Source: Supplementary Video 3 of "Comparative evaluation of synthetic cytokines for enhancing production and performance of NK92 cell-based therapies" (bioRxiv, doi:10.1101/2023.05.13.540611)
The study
The authors engineer NK92, a human natural killer-like cell line derived from a non-Hodgkin lymphoma and usually grown with added recombinant IL2, to make membrane-bound or soluble synthetic cytokines. They compare the cells' growth, killing of tumour cells and effects on neighbouring cells.

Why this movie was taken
It is one of three growth movies, of NK92 transduced with an empty vector (Video 1), membrane-bound IL2 (Video 2) or membrane-bound IL15 (Video 3, this one). Membrane-bound IL15 is IL15 fused to its receptor chain IL15Rα. The cells are cultured in cytokine-free medium, with no tumour cells, and filmed by time lapse. It is a single greyscale view, apparently transmitted light, with no fluorescent marker shown. The printed clock reads 89h37m in the last frame; the first frame has no clock and differs in brightness and framing. Frame interval, objective and scale are not stated for this movie. The curved edge in the view is not labelled.

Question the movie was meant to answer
How do the amount, arrangement and appearance of these cells change, if at all, over several days without added cytokine?

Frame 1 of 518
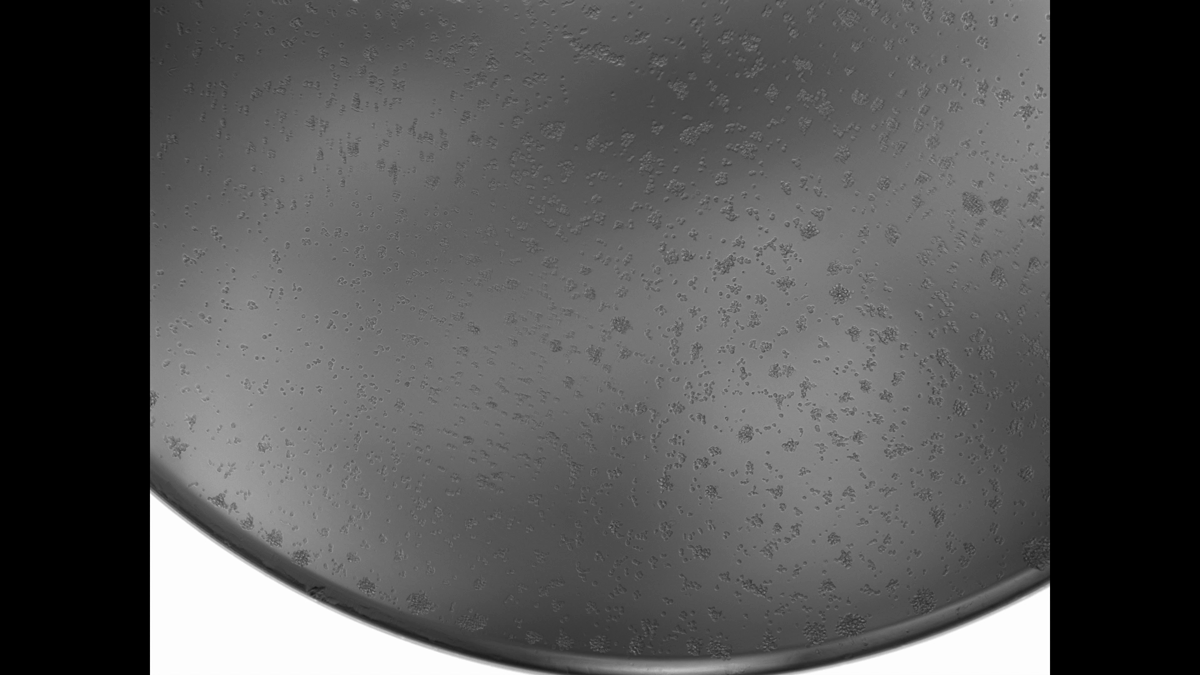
NK92 cells are lymphocytes that live in suspension, settling loosely on the dish floor and sticking to one another rather than spreading on it. In NK92 cultures generally, clumping accompanies healthy growth, probably through integrins such as LFA-1 binding ICAM-1 on neighbours. The parental line depends on added IL2, which signals through the IL2Rβ and common γ chains to JAK1/JAK3 and STAT5, sustaining survival and division; without it, these cells usually stop dividing and die within days. IL15 uses the same two signalling chains, and fusing it to IL15Rα on the membrane should let a cell stimulate itself or a neighbour it touches. The movie tests whether that tethered signal can replace the missing cytokine.

At the start the population is sparse and dispersed: single cells, pairs and small irregular clusters, the larger ones perhaps a few dozen cells, lie separated by much open floor. Clusters are somewhat larger along the curved edge, probably the well wall, where cells may have collected on settling. Individual rounded cells remain distinguishable within many clusters, so aggregation is loose. One frame cannot show whether clusters formed by division or by adhesion after plating, nor whether cells are signalling. Stretched outlines in places probably reflect optical distortion, not elongated cells.

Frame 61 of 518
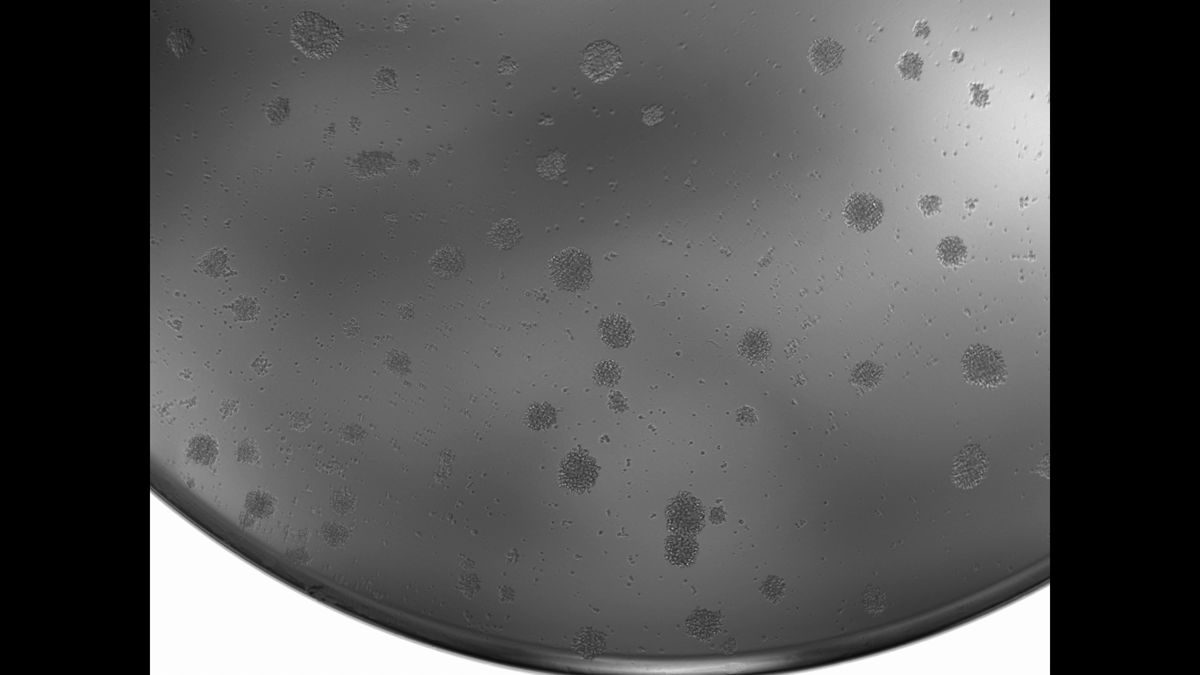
The cells have gathered from many scattered singles and small, irregular groups into a few dozen rounded, compact clusters, most holding perhaps tens of cells and the largest probably a hundred or more, with far fewer small groups on the floor between them. Loss of the small groups as large clusters appear points mainly to motile lymphocytes meeting, sticking and merging, probably through LFA-1 and ICAM-1. Two large clusters in contact near the well wall may be fusing. Rounding suggests that cell-cell adhesion outweighs attachment to the floor.

The process itself was not caught: the opening view is a held still that gives way to this arrangement. The two matching growth movies label the same pair of opening views 0h and 6h, so gathering here probably took about six hours, mostly too fast for division. The empty-vector cells formed similar clusters between those two views, so tethered IL15 is not needed for this step. Stacking hides the total, so growth is not yet shown. Tight contact would let membrane-bound IL15 engage IL2Rβ/γc on neighbours, though clustering alone does not demonstrate that signalling.

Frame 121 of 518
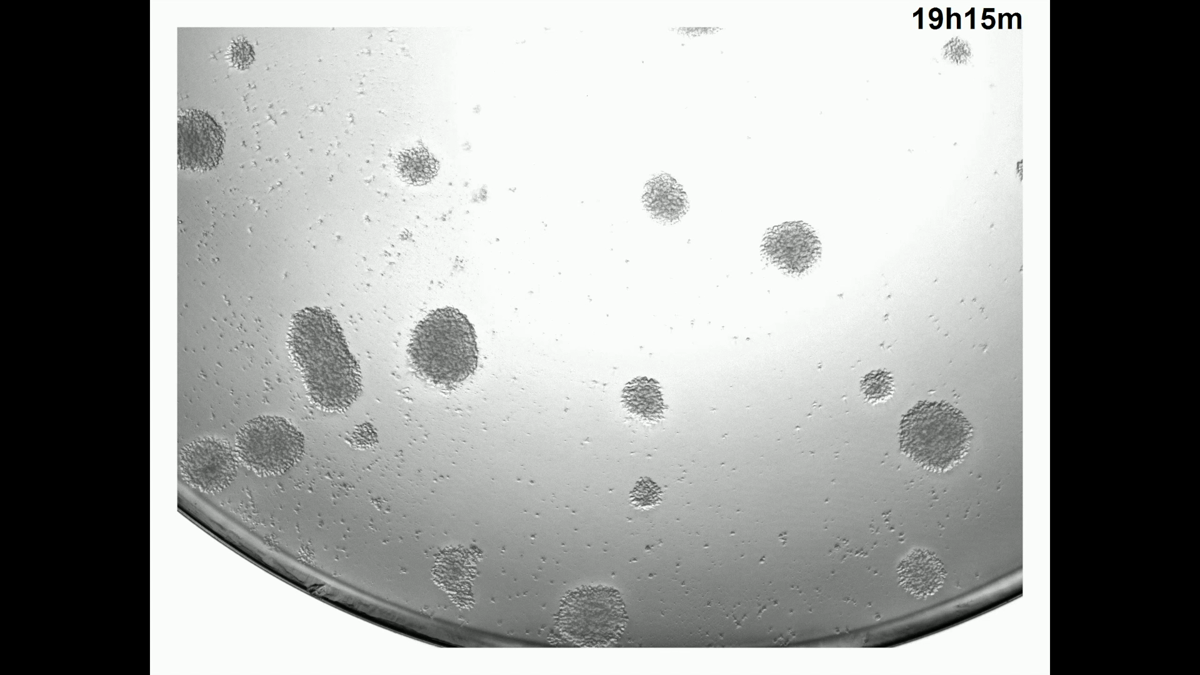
The NK92 cells are now concentrated in roughly a third as many clusters, with the largest clearly broader and darker, so more cells are probably stacked in depth. Cluster fusion explains much of this: near the well wall, one elongated, two-lobed body with a shallow waist looks like two aggregates rounding into one, and another pair touches beside it. Cell-cell adhesion probably drives this, minimising exposed surface as cells rearrange.

Because bigger clusters replace many smaller ones, and the total area they cover looks roughly similar, merging could account for most of the change; division may contribute but remains unproven. Clusters drifting out of view could also lower the count, and individual merges cannot be traced across this gap. Glare hides loose cells in the centre, but small cells or debris persist elsewhere. At 19h15m the clusters remain cohesive, without obvious break-up, which is compatible with survival on tethered IL15, though early cytokine withdrawal might look similar.

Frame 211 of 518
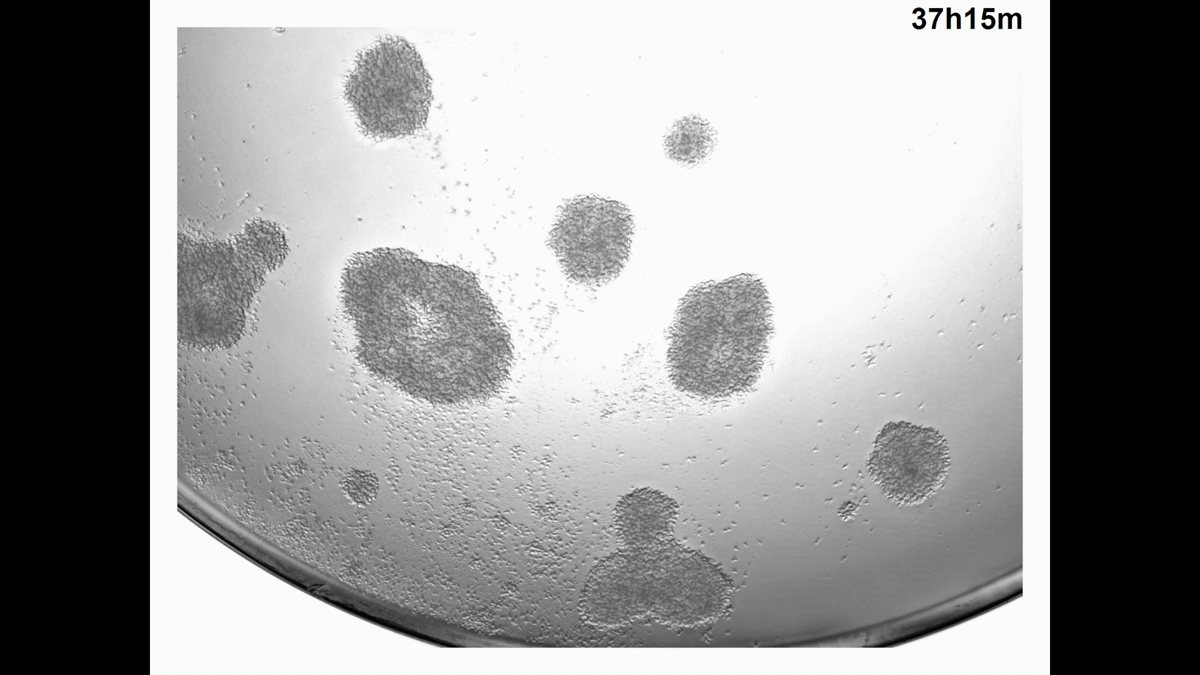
The NK92 population now looks as though it is expanding as well as merging. About half as many clusters remain in view at 37h15m, yet together they cover clearly more floor, perhaps nearly twice as much, and loose cells have become dense near one stretch of the well wall, mostly after 25h. Fusion alone would not add area, so division is the likelier source, consistent with tethered IL15 driving IL2Rβ/γc and STAT5. Flattening or clusters drifting in could still inflate the gain, and the loose cells may be shed cells, new daughters or partly dying cells.

Fusion continues: a round and a crescent-shaped cluster lie side by side at 31h15m, and a broad ring with a pale centre occupies that region six hours later. They probably joined around a gap; a thin centre is another possibility, and nothing specifically indicates a dead core. By the wall, a three-lobed body has not yet rounded up, so fusion is outpacing rearrangement there.

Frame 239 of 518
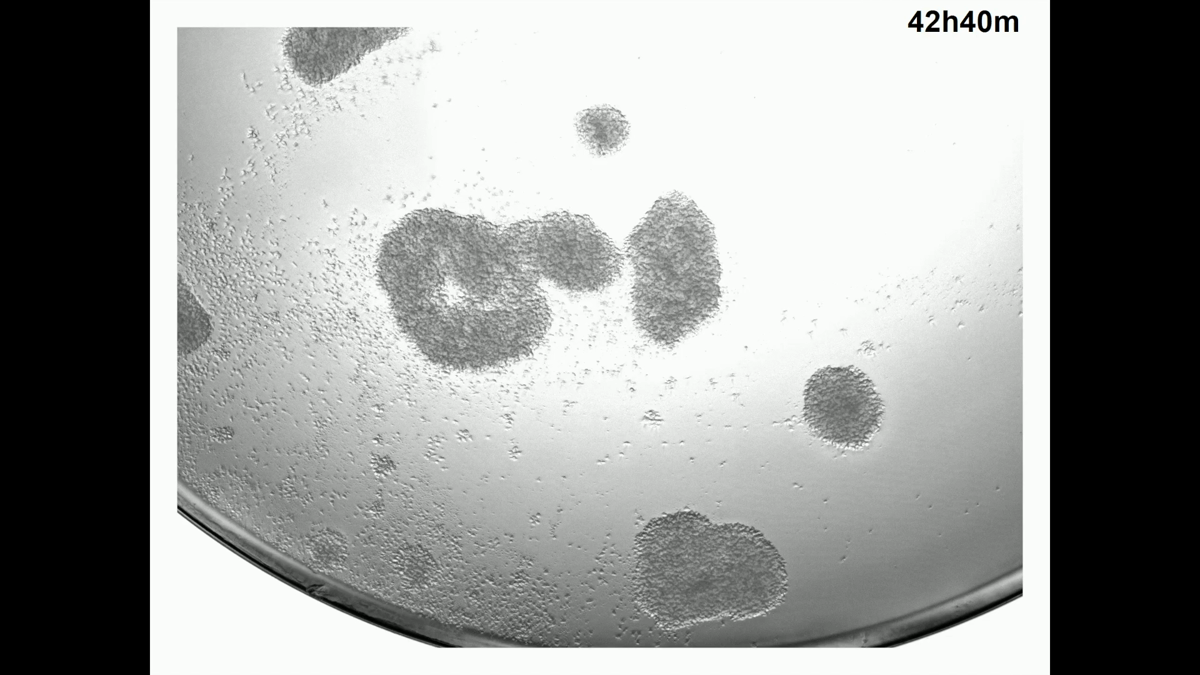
The NK92 clusters are still coalescing, and fused bodies are now clearly remodelling. Over about five and a half hours the ring and its round neighbour closed the distance and joined through a broad bridge, while a third cluster now almost touches, perhaps through a thin strand of cells. The ring and the third cluster moved toward each other, so drift of the whole field cannot explain the approach; collective crawling is likely, though local fluid flow could contribute. By the well wall, the three-lobed body has become a smoother two-lobed one, so rearrangement is catching up with fusion there, probably as cells exchange neighbours to maximise adhesion.

The ring's pale centre now extends as a curved slit, favouring a gap or thin region over a dead core. Loose cells near the wall include several new small groups, so some probably remain adhesive. With two clusters leaving view, covered area cannot show further growth here.

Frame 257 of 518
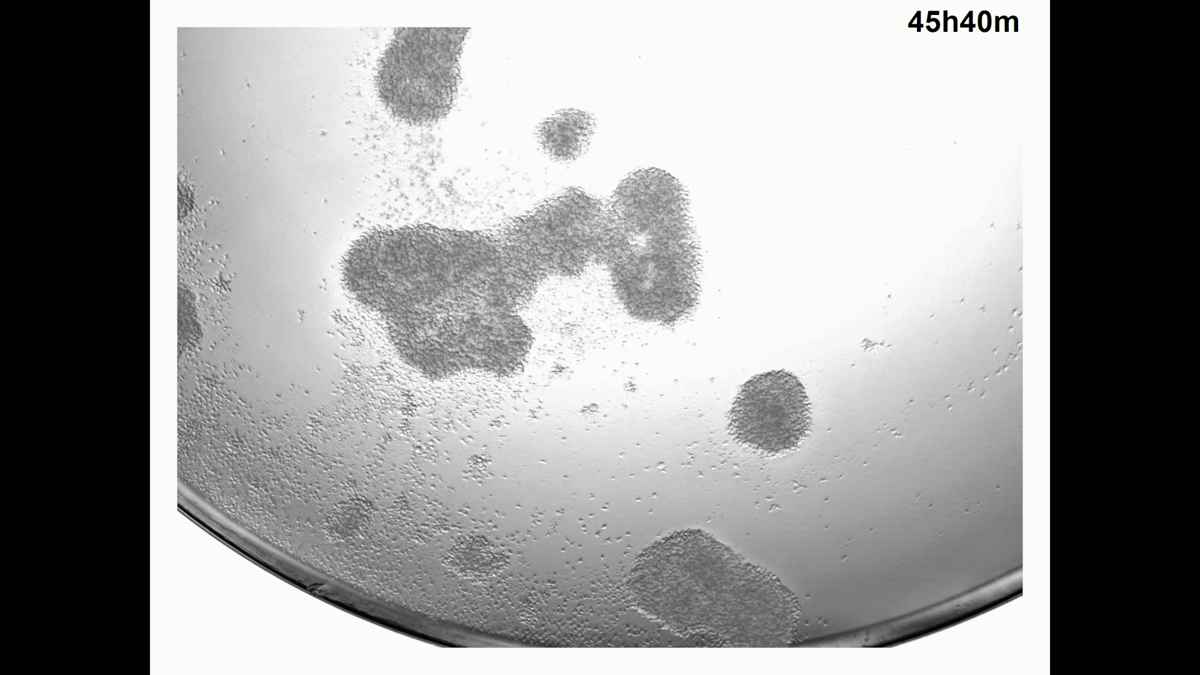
The NK92 clusters are knitting into one large connected aggregate. The third cluster, at first almost touching, gained a thin strand of cells by about 43h40m that thickened into a bridge by 45h40m, so adhesion at a small contact is probably recruiting more cells. The former ring filled in, mostly after 44h40m, as its outline became angular and notched. Its outer footprint did not obviously expand, so inward rearrangement explains closure better than division.

This closure further weakens the dead-core reading. Two pale spots opened meanwhile in the third cluster, probably thin regions as cells shift under tension, though local cell loss cannot be excluded.

Two unattached clusters moved closer from different sides. Loose cells shifted alongside one of them, so fluid flow may contribute more to approach than I suggested earlier. By the wall, the two-lobed body smoothed towards an oval. The cells remain cohesive and dynamic near two days, compatible with IL15 support, but growth is not resolved here.

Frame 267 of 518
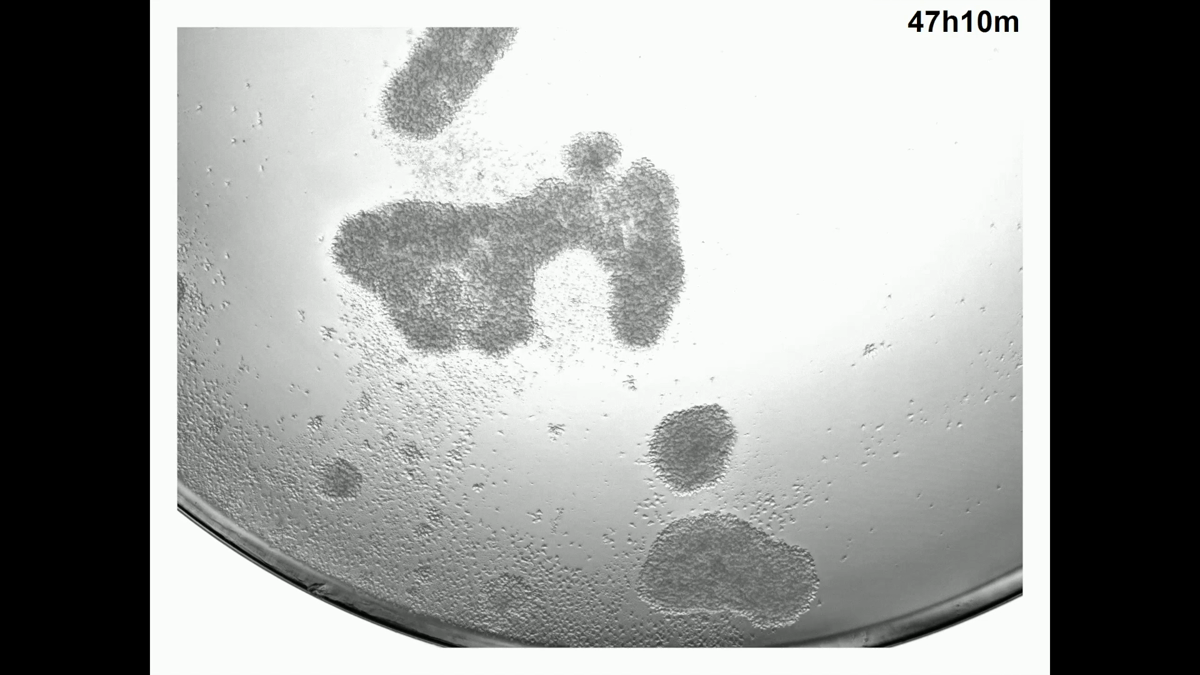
The NK92 aggregate is still recruiting neighbours and reshaping internally. The third cluster is now joined to the main body by a broader, continuous bridge, and the small cluster beside that junction closed in steadily and touched it by 47h10m; whether it has adhered is not yet clear. In the third cluster, one pale spot closed by 46h10m while the other stretched into a narrow slit, and new thin patches appeared in the former ring. Such quick opening and closing fits cells shifting under tension better than local death.

The round cluster moved about its own diameter and now almost touches the wall cluster. Some small groups nearby stayed put, so this is not field drift; collective crawling or flow that moves weakly attached clusters remain possible. The wall cluster did not keep rounding as I suggested: it is two-lobed again, so its relaxation is reversible, probably through internal cell movement. The cells remain adhesive and active, but covered area cannot establish division here.

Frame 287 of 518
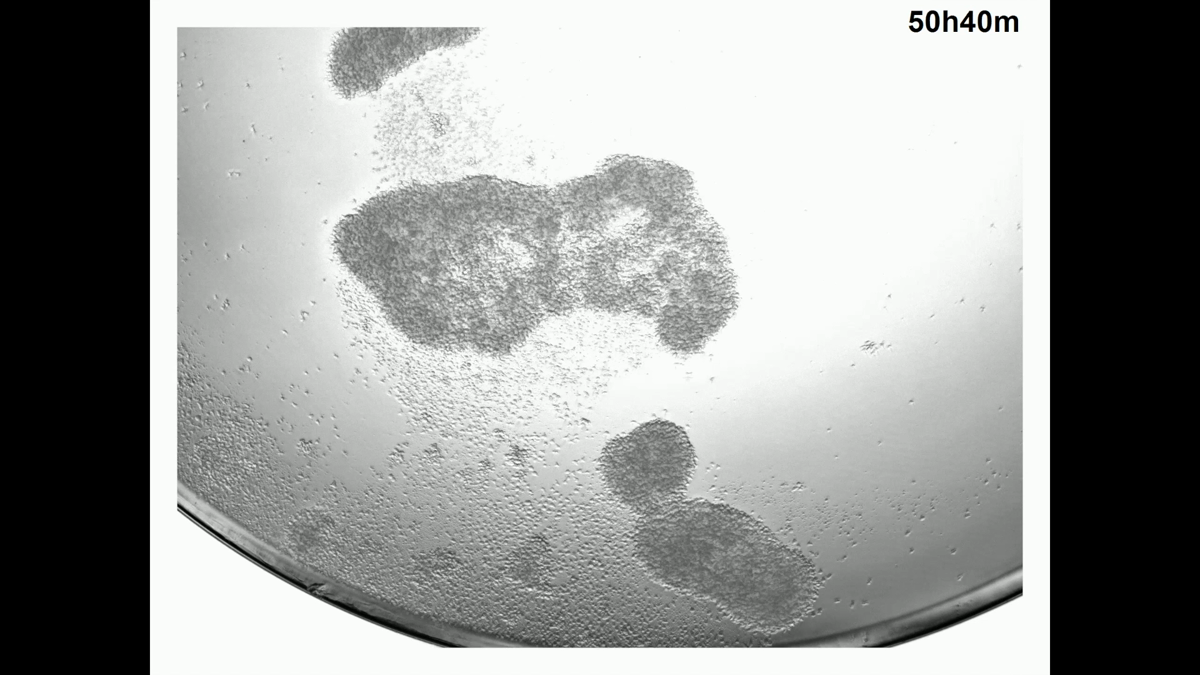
The NK92 cells keep fusing, and the new joins are becoming mixed tissue-like masses. The small cluster did adhere: it lost its separate outline within about an hour. A thin region opened where it joined, became a clear hole by 48h40m, and was still open, reshaped, two hours later. It therefore lasts longer than the gaps I described earlier, but its site at the junction fits cells being pulled outward better than a dying core. Meanwhile the bridge thickened and the arm of the third cluster shortened, making the bay shallower.

The round cluster first moved away from the wall cluster, almost touching that arm by 49h10m, then reversed and joined the wall cluster by 50h10m through a narrow neck. Near contact is thus not yet commitment; adhesion probably captures clusters moved by crawling or flow.

Loose cells look denser near the wall, and one small cluster there loosened, so shedding may contribute alongside division. Continued cohesion at 50h40m remains compatible with tethered IL15 support.

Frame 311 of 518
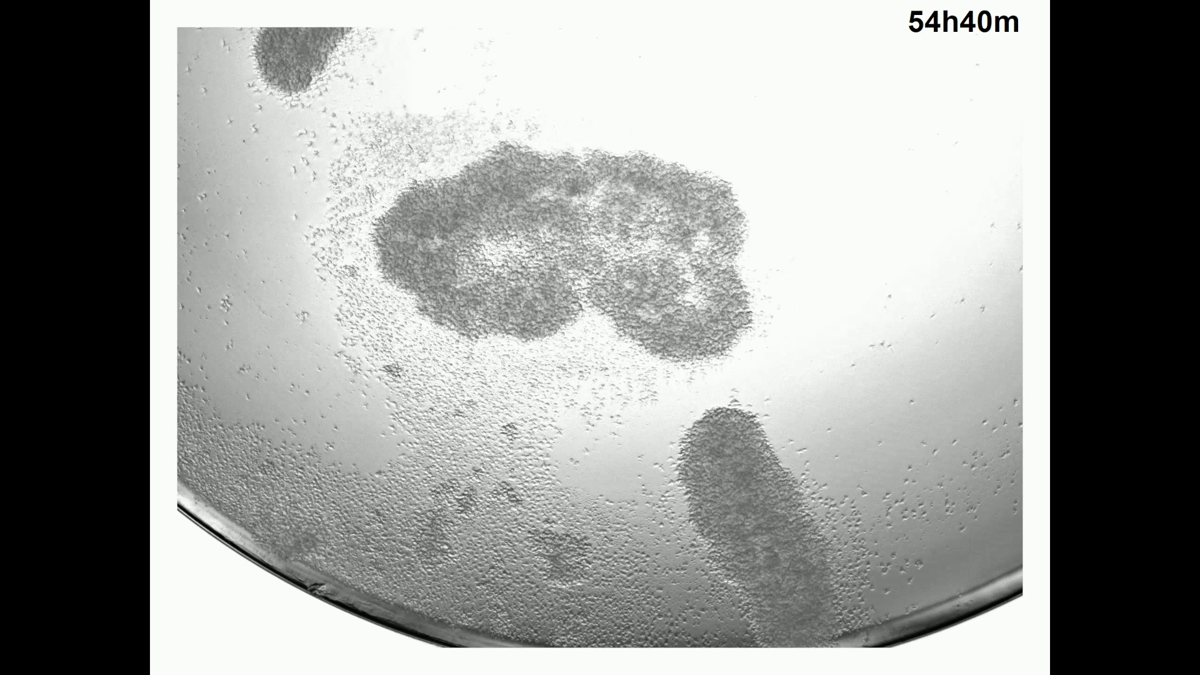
The NK92 cells are turning the earlier joins into continuous masses. Between the round and wall clusters, the narrow neck widened within an hour, became a shallow waist by 52h40m and was nearly gone by 53h40m. The product remains a rod that swung toward the wall instead of rounding up, so cells fill a neck, probably by crawling and exchanging neighbours, faster than the whole body relaxes.

In the large aggregate, the bay narrowed to a cleft as its arm broadened into a lobe. The hole where the small cluster joined closed by about 52h40m; a slit then opened between the two halves and largely closed by 54h40m. This again favours shifting tension over a dying core.

Loose cells now fringe the aggregate's outer end, which withdrew mostly in the last hour. They may be left behind, shed or newly divided. The aggregate became more compact without clearly gaining area, so continued cohesion fits IL15 support but growth is not resolved here.

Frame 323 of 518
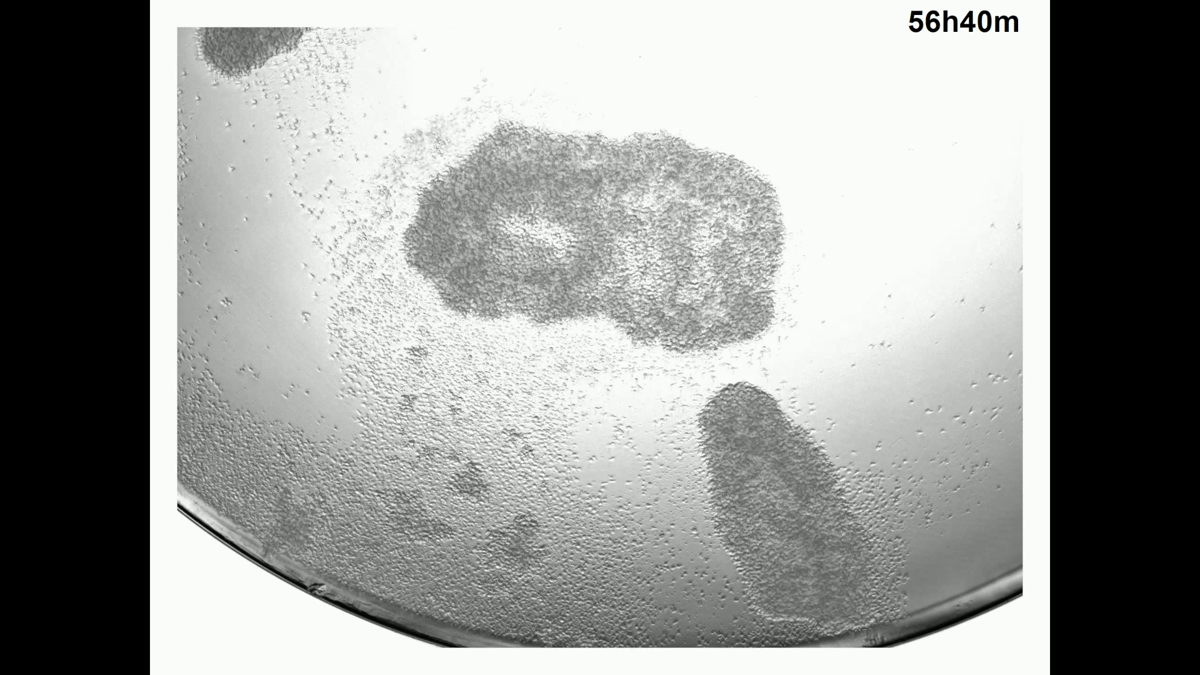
The NK92 aggregate is now behaving as one body, with its cells filling the remaining seams. The cleft between its halves was still deep at 55h10m, became a shallow step by 55h40m, and has since almost gone; the notch in its outer margin flattened and then bulged. Cells probably crawled into these concave places, where they can touch more neighbours.

The joined region and the half nearer the rod look paler and patchier, so cells probably spread from a thicker pile into fewer layers. Any small gain in covered area therefore cannot be read as division. The pale centre in the other half persisted, narrowing and reopening, so not every thin region closes quickly.

The rod drew its far end back from the wall and became a broader, tapered body, with loose cells around that end, perhaps left behind. The aggregate shifted away from its trailing loose cells while the cluster beyond moved the opposite way, arguing against uniform drift. Small groups persist among the loose cells, and cohesion remains compatible with IL15 support.

